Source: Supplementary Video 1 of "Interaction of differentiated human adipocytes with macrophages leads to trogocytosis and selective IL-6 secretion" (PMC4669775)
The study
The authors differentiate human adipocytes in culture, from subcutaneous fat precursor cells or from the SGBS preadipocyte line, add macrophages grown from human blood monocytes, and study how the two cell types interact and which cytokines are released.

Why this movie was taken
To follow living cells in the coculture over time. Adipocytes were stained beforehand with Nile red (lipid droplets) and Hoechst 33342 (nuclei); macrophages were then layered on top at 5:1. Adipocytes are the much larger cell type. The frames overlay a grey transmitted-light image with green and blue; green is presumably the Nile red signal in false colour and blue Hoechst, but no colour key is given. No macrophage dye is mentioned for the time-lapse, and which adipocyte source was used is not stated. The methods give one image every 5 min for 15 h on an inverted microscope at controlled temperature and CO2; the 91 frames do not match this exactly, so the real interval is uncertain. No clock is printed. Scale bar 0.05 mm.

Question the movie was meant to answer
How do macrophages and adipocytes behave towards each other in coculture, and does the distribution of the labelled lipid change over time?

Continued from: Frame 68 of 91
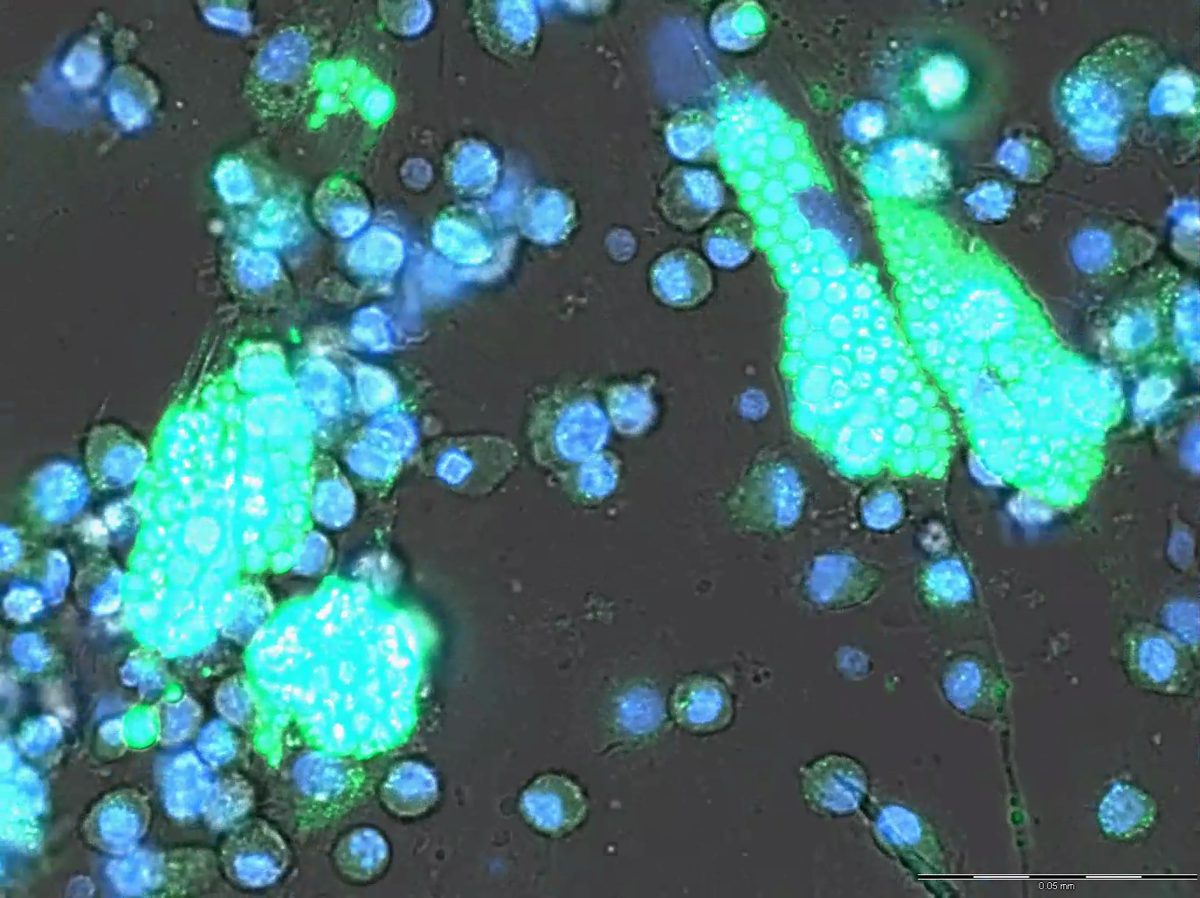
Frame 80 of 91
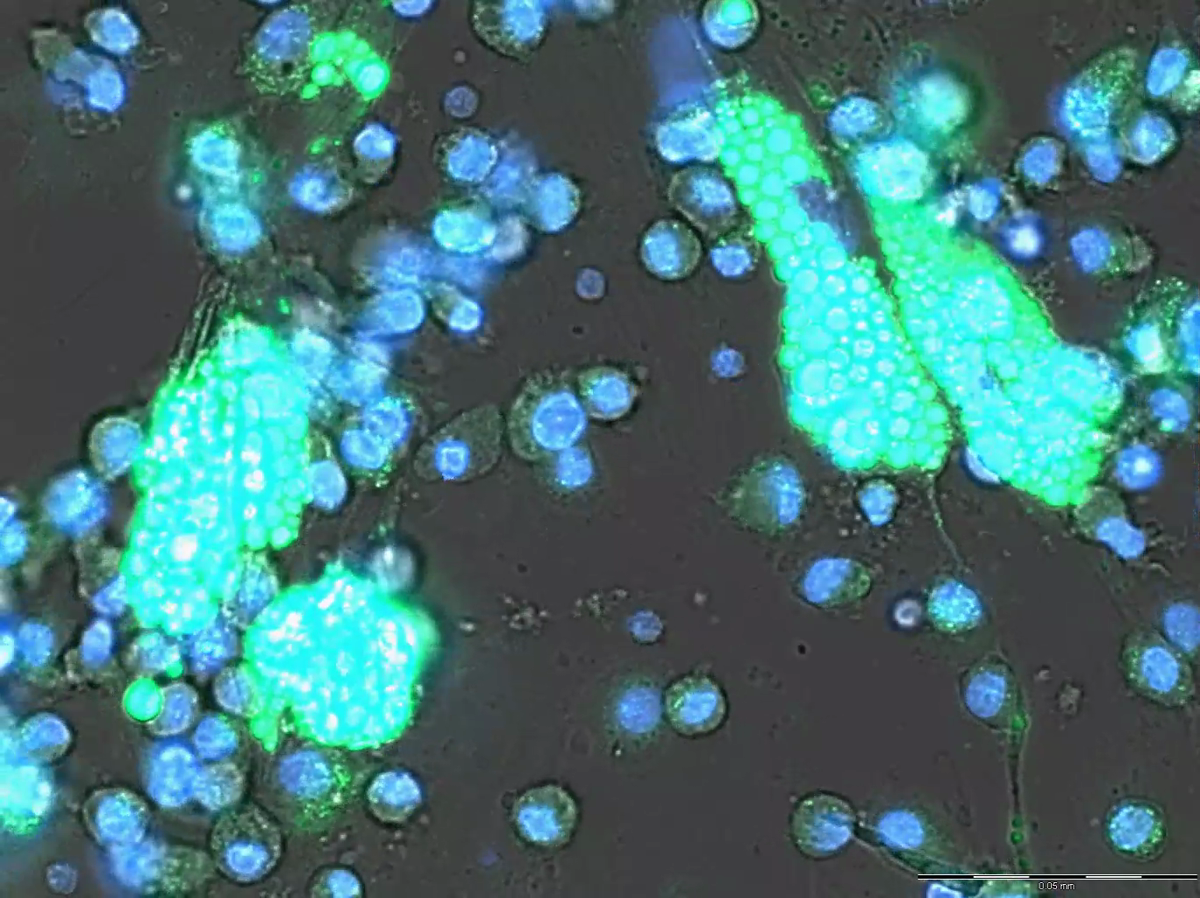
The macrophages keep probing fat-cell surfaces without opening them. Along the outer edge of the opposite pair, one small cell reaches the upper flank, stretches across its margin midway through the interval and then shortens; small, rounded cells lie beside that edge at the end. The adipocyte beneath keeps its outline and tightly packed droplets, so this contact does no visible damage, although uptake too fine to see remains possible.

Macrophages now also let lipid go. The smallest droplet comes off its cell early in the interval and lies outside its outline, so at least part of its earlier hold was probably adhesion to the surface. Near the top, a macrophage rounds off and backs away from a few lipid specks it had been carrying at its edge. The larger free droplet moves about 5 µm and stays against a macrophage's margin, not inside it; the oval droplet remains within its cell's outline. The droplet cluster near the top shifts about 5 µm together with the adjoining nucleated cell and a thin, fibrous sheet around it, so this lipid probably belongs to a small, spread fat cell or precursor.

The left pair shifts roughly 4 µm toward its upper fibres, both ends moving the same way. Surviving tethers are probably still pulling the cells as lower adhesions yield. The lowest adipocyte stays rounded, and bulk lipid remains in the adipocytes.

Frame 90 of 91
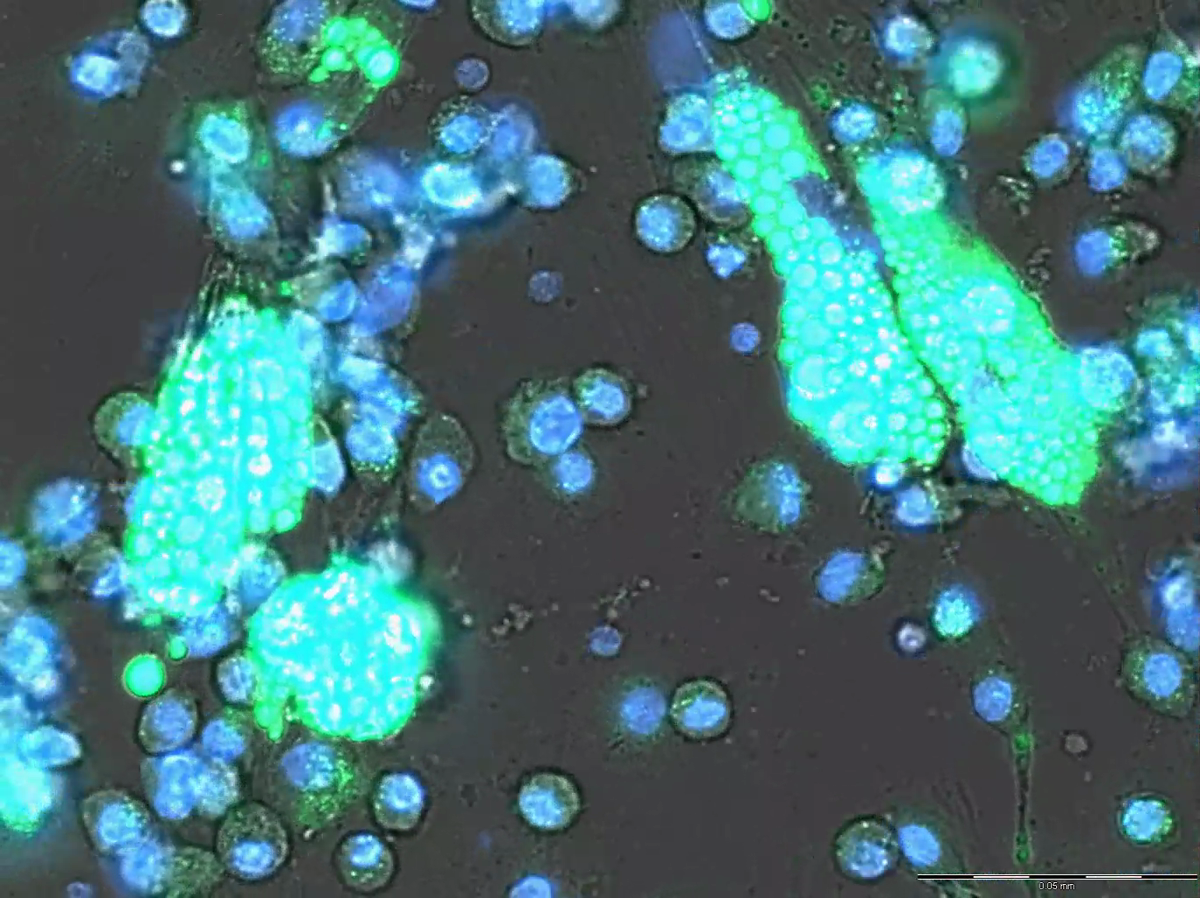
The macrophages keep turning over at the fat-cell surfaces, and contact is often reversible. One on the outer flank of the left pair slides onto the adipocyte, becomes hard to follow midway, then a rounded cell, probably the same one, re-emerges. On the other flank, macrophages briefly stretch between the nearby cluster and the adipocyte edge, then shorten and rearrange. Another group piles up late against the outer edge of the opposite pair, beside the macrophage that has stayed docked there. Local chemoattractants or macrophage-macrophage adhesion could gather them, but the adipocyte shows no visible rupture.

The case for engulfment is now weak. The oval droplet, inside its macrophage's outline until the last moment, slips out by about 3 µm between two successive images and lies mostly beyond the cell's edge, partly out of view. Such a quick exit fits a droplet held in a surface fold or pressed under the cell better than one sealed in a phagosome, though expulsion is possible. The smallest droplet stays outside. The larger one moves about 4 µm, and the macrophage beside it rounds away, leaving it free.

The left pair creeps another 3-4 µm toward its fibres. Near the movie's end, bulk lipid remains in the adipocytes: the visible behaviour is scanning, some lasting contact and local handling of loose lipid, not wholesale transfer.

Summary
Adipocytes hold triglyceride in packed droplets, while small, presumed macrophages crawl among them and handle stray lipid. By frame 14 most macrophages had rounded and carried Hoechst, but they kept moving, and by frame 32 some were clearly migrating. They stretched, clustered and climbed onto fat cells; some left, while a few stayed docked, all without visibly rupturing one. Between frames 14 and 56 they pulled on loose droplets, and two droplets came to lie within macrophage outlines. Both ended up outside: the smaller from about frame 70, the larger oval one suddenly at frame 90.

The adipocytes changed shape more than they lost lipid. The lowest cell contracted from roughly 70 µm in frame 1 to 43 µm by frame 24 and 33 µm by frame 44, moving toward the left pair, then stabilised. The two masses of the left pair, perhaps one cell, closed up by frame 24-32 and then crept together toward their fibres through frame 90. Probably adhesions failed under cortical tension.

No clock is printed. Every sixth frame or so repeats the one before, so the 91 frames hold about 76 distinct images: about 6 h at 5 min each, or 15 h if the interval was 12 min.

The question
The movie answers this partly. On behaviour it is fairly clear: many macrophages touch, scan and leave adipocytes (frames 56-90), others stay, such as one on the outer flank of the opposite pair from about frame 9 to the end, and adipocytes contract or shift without visible rupture. Whether macrophages cause the contraction is unresolved, because there is no adipocyte-only control.

On lipid, labelled droplets do move: the adipocytes' stores are compacted, and free droplets are dragged. Possible uptake is best seen in frames 24 and 44, but the later release of both droplets argues for surface holding, or at least against stable engulfment. A large free droplet, about 7 µm, remains free at the end. No bulk transfer is visible. In other work, macrophages digest dead adipocytes outside the cell, in sealed acidic contacts, and take up fragments (PMC4878183); this movie could not show that. Faint signal in small cells cannot decide the matter, since Nile red redistributes, focus varies and lipid signal partly saturates.

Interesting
First, the opposite adipocyte pair also creeps. Droplets near the lower and upper ends of its inner cell rise about 9 and 7 µm between frames 1 and 90, while lipid debris on the substrate beside its tip stays within about 1 µm from frame 24 on. I am fairly sure of the movement; tether tension is a guess. Image adipocytes alone, with and without a myosin inhibitor, alongside adhesion and actin markers.

Second, a thin strand below that pair carries Nile red-positive beads. A macrophage settles over the upper bead by frame 2 and stays there, and between frames 44 and 90 both beads slide about 12 µm away from the pair. The strand is therefore probably a retracting process, perhaps of a precursor, rather than a fibre pulled in by the adipocytes; its origin is uncertain. Label adipocyte membrane and perilipin, and check bead uptake by confocal imaging.

Third, added cells gain Hoechst by frame 14, even away from adipocytes, and initially unlabelled small cells in the paper's second movie do the same. Dye carry-over through the medium is likely, which warns against using such dyes as cell tracers. Add macrophages to conditioned medium from stained cultures, and repeat with genetically encoded labels.

